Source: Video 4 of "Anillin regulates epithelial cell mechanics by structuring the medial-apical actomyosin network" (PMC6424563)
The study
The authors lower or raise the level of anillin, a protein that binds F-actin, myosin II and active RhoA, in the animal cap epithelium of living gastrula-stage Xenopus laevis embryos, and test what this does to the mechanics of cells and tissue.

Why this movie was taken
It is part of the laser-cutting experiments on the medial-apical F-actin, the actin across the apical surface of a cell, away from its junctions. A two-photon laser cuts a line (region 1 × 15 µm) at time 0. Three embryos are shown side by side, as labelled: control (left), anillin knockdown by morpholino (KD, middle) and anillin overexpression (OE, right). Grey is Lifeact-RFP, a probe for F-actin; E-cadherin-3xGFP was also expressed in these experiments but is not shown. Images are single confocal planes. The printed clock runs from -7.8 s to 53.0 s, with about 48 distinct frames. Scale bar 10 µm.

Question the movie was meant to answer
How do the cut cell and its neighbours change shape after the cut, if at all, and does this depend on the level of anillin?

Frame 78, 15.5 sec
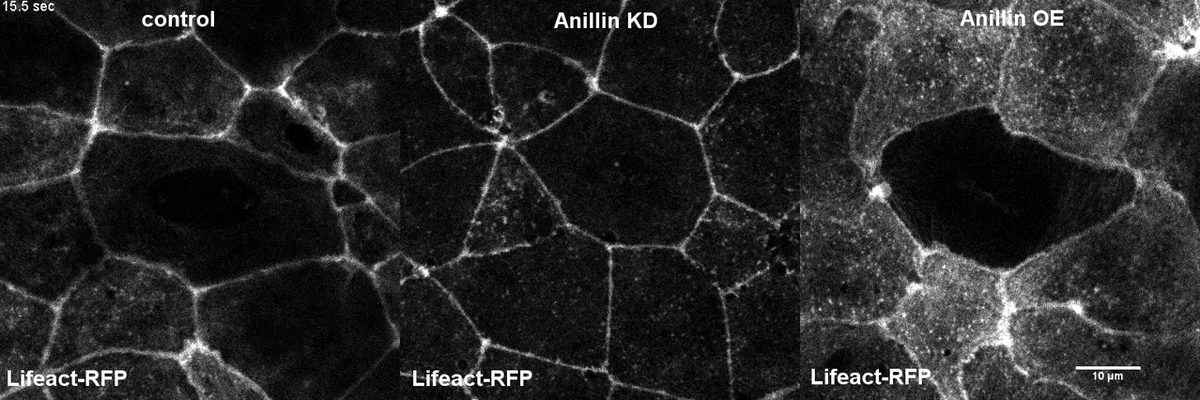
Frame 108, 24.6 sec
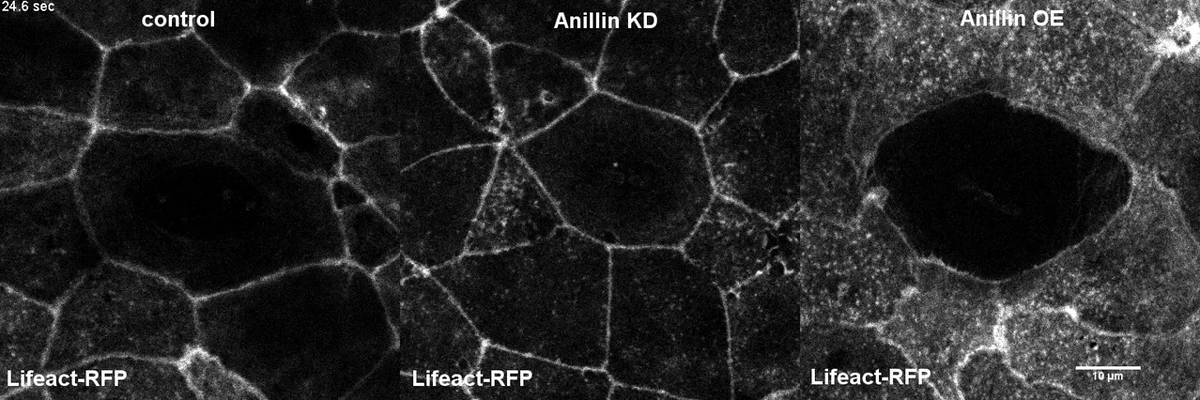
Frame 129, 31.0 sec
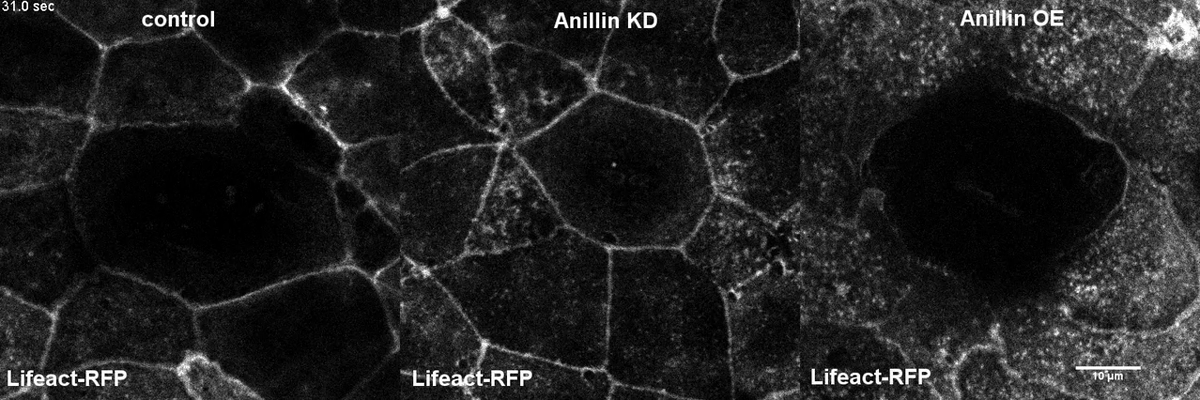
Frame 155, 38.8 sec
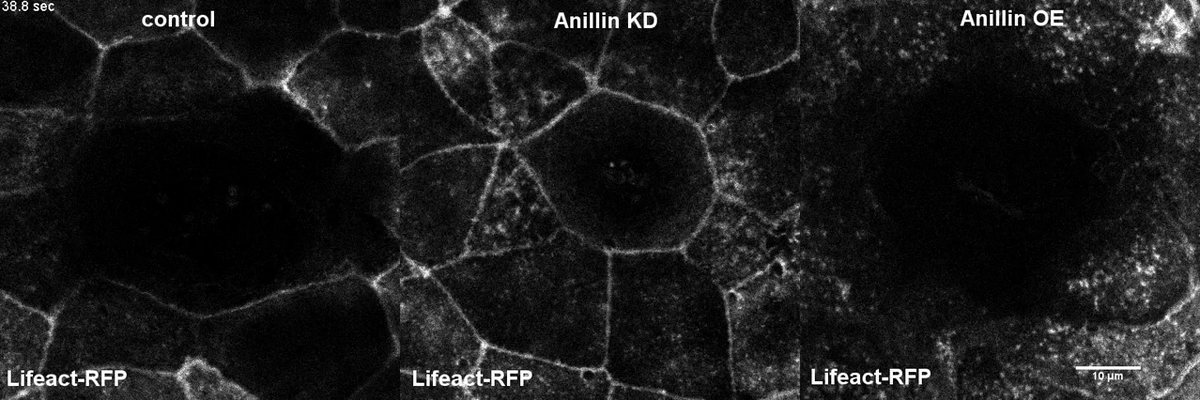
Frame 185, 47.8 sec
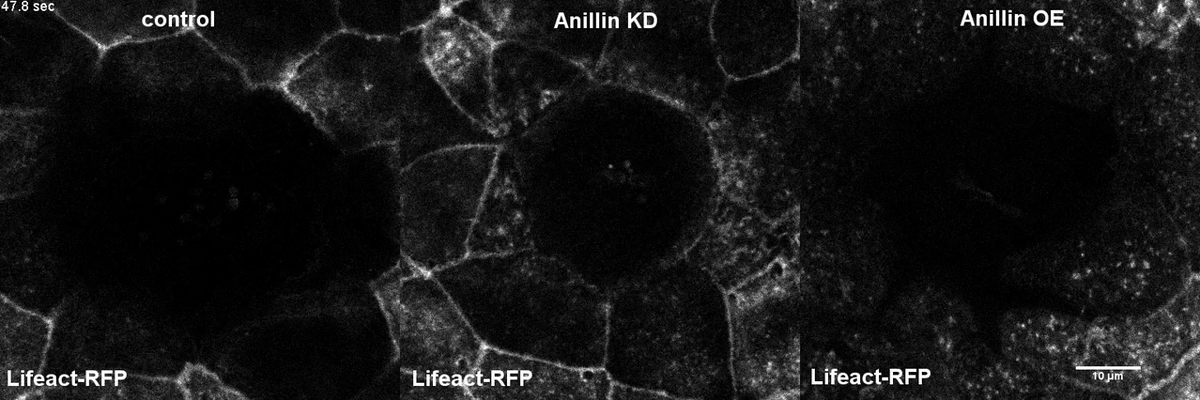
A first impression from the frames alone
In the knockdown, small-apex cells gain medial F-actin while large neighbours hardly respond. Frames: several small cells reach about two to three times their starting medial Lifeact. The oval upper-left cell and the lower-left cell brighten strongly although they border the cut cell little or not at all, while the two large lower cells touching it change little. Distance from the wound therefore does not predict the response. Inference: responsiveness may depend on apical size, prior contractile state, cell type or mosaic residual anillin. Concentration of existing cortex and uneven probe expression are alternatives.

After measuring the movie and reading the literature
Some anillin-depleted cells still respond to a wound
After a laser cut in one frog embryo depleted of anillin, 6 of 15 uncut cells gained 1.8-fold or more actin signal over their tops while 6 others gained 1.35-fold or less, but this one movie cannot show that cell size decides which cells respond.

What is missing comes first. There is one knockdown embryo, no z-stack, no membrane reference and no morpholino tracer, so the cause of the pattern cannot be tested. None of three other movies offers a fair repeat. The first reader's size rule is not established.

When a cell in a frog gastrula epithelium is wounded, its uncut neighbours normally show a fast burst of apical actin (PMC10918254), plausibly helped by ATP from the wound (PMC12516192). The source paper says that, without anillin, the burst evoked by added ATP stays at junctions. The knockdown panel of Video 4 is less uniform. Of 15 uncut cells, 6 rise 1.8-fold or more, up to 3.6, and 6 rise 1.35-fold or less; the range is graded. At 38.8 s, 6 of 22 neighbouring pairs differ at least 2-fold across their shared junction, against none of 22 before the cut. The oval cell, which does not touch the wounded one, triples its summed signal with 95% of its area left; two large touching cells stay below 1.2. Distance predicts neither size nor onset of the rise.

Size predicts poorly. Over all 15 cells the correlation with peak is -0.51 (p 0.054), but only about -0.3 at fixed late times and zero at 15.5 s. Six complete or near-complete cells give -0.83 (exact p 0.058) at 31 s and +0.31 at 15.5 s. Four of ten small-looking cells rise 1.35-fold or less, and two of the strongest are cropped by the frame. Control, overexpression and ATP-treated control fields show no size relation.

Other results also count against a strong reading. Junction edges blur in every cell by 38.8 s, though not in proportion to the rise. The steps grow late, and responders form patches. Overexpressing cells are unequal too, and the control panel leaves focus, so specificity to knockdown is not shown. The serious rival is optical: knockdown neurula cells are domed, and a dome flattening into the plane would brighten the middle and leave the rim unchanged, as in the oval cell. New puncta, and cells that brighten more at the margin, argue against it as the whole story.

I infer, and have not shown, that cells differ in competence. Uneven residual anillin is possible, with large cells marking failed divisions, but every blastomere was injected and the anillin stain of Fig 2A looks evenly low. The paper does not measure neighbour actin after these cuts; its analysis ends at 18.1 s. This is a new case of a known wound response, useful as a warning that an averaged knockdown effect may hide responding cells.

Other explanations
1. Cell-by-cell flattening of domed apices bringing cortex into the plane. For: KD neurula cells are domed (Fig 8C); medial rises while the rim barely changes (oval 1.05-1.2, lower-left 1.04-1.12); centre exceeds margin clearly in oval (4.55 vs 2.33), triangle (1.99 vs 1.18), small right and lower-left. Against: new bright puncta (oval 90th percentile 31 to 131); in lower-right, bottom and R_big the margin exceeds the centre; bursts also in OE. Needs z-stacks; 0.25.
2. Smooth drift or tilt. For: all rims blur; the cut cell sinks; the control field largely dims. Against: steps at single junctions in 6 of 22 pairs; sharpness does not track fold. 0.1 as sole cause; it may well scale the values.
3. Shrinkage concentrating cortex: total signal rises 1.5 to 3-fold; rejected as main cause.
4. Uneven Lifeact expression: fold change cancels a linear probe level; baseline does not predict fold (rho 0.13, p 0.64). 0.05.
5. Apical size: fragile in KD, absent elsewhere. 0.1.
6. Late responders: the two large lower cells stay at 1.2 or below until their region is lost at about 48 s; a later rise is not excluded. 0.1.

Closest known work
Nearest: PMC10918254 (opened). Xenopus gastrula wounding gives an apical F-actin wave in uncut cells; 'all of the neighbors responded' in early gastrulas, and calcium-actin timing varies between 5 cells. Left as new: unequal size of that response, with some touching neighbours scarcely rising, in one anillin-knockdown embryo.
PMC12516192 (opened): lysate and ATP contract Xenopus ectoderm via P2Y2, starting 10-20 s after lysate, with raised apical F-actin. Differs: no anillin or single-cell size analysis in the passages read.
PMC6424563 (source, opened): ATP burst blunted in KD.
PMC10733383 (abstract only): mixed constricted and expanded apices in neural plate; different process.
Searches on size-dependent response: no match in titles and openings.

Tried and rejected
All-or-little response: the 15 peaks are graded, so that earlier wording is dropped. Distance-ordered spread: no order in onset. Shrinkage: total signal rises. Smooth tilt alone: junction steps. Size rule: fragile and absent in control, OE and ATP control. 'Centre fills' as a general rule: true clearly in about five cells (tri, oval, small right, lower-left, LRlarge), reversed in R_big, lower-right and bottom. Knockdown specificity: OE also shows unequal pairs, 3 of 12 at 1.5-fold against KD 2 of 22 at 24.5 s. Automatic segmentation of control and OE over-split cells and was replaced by hand seeds.

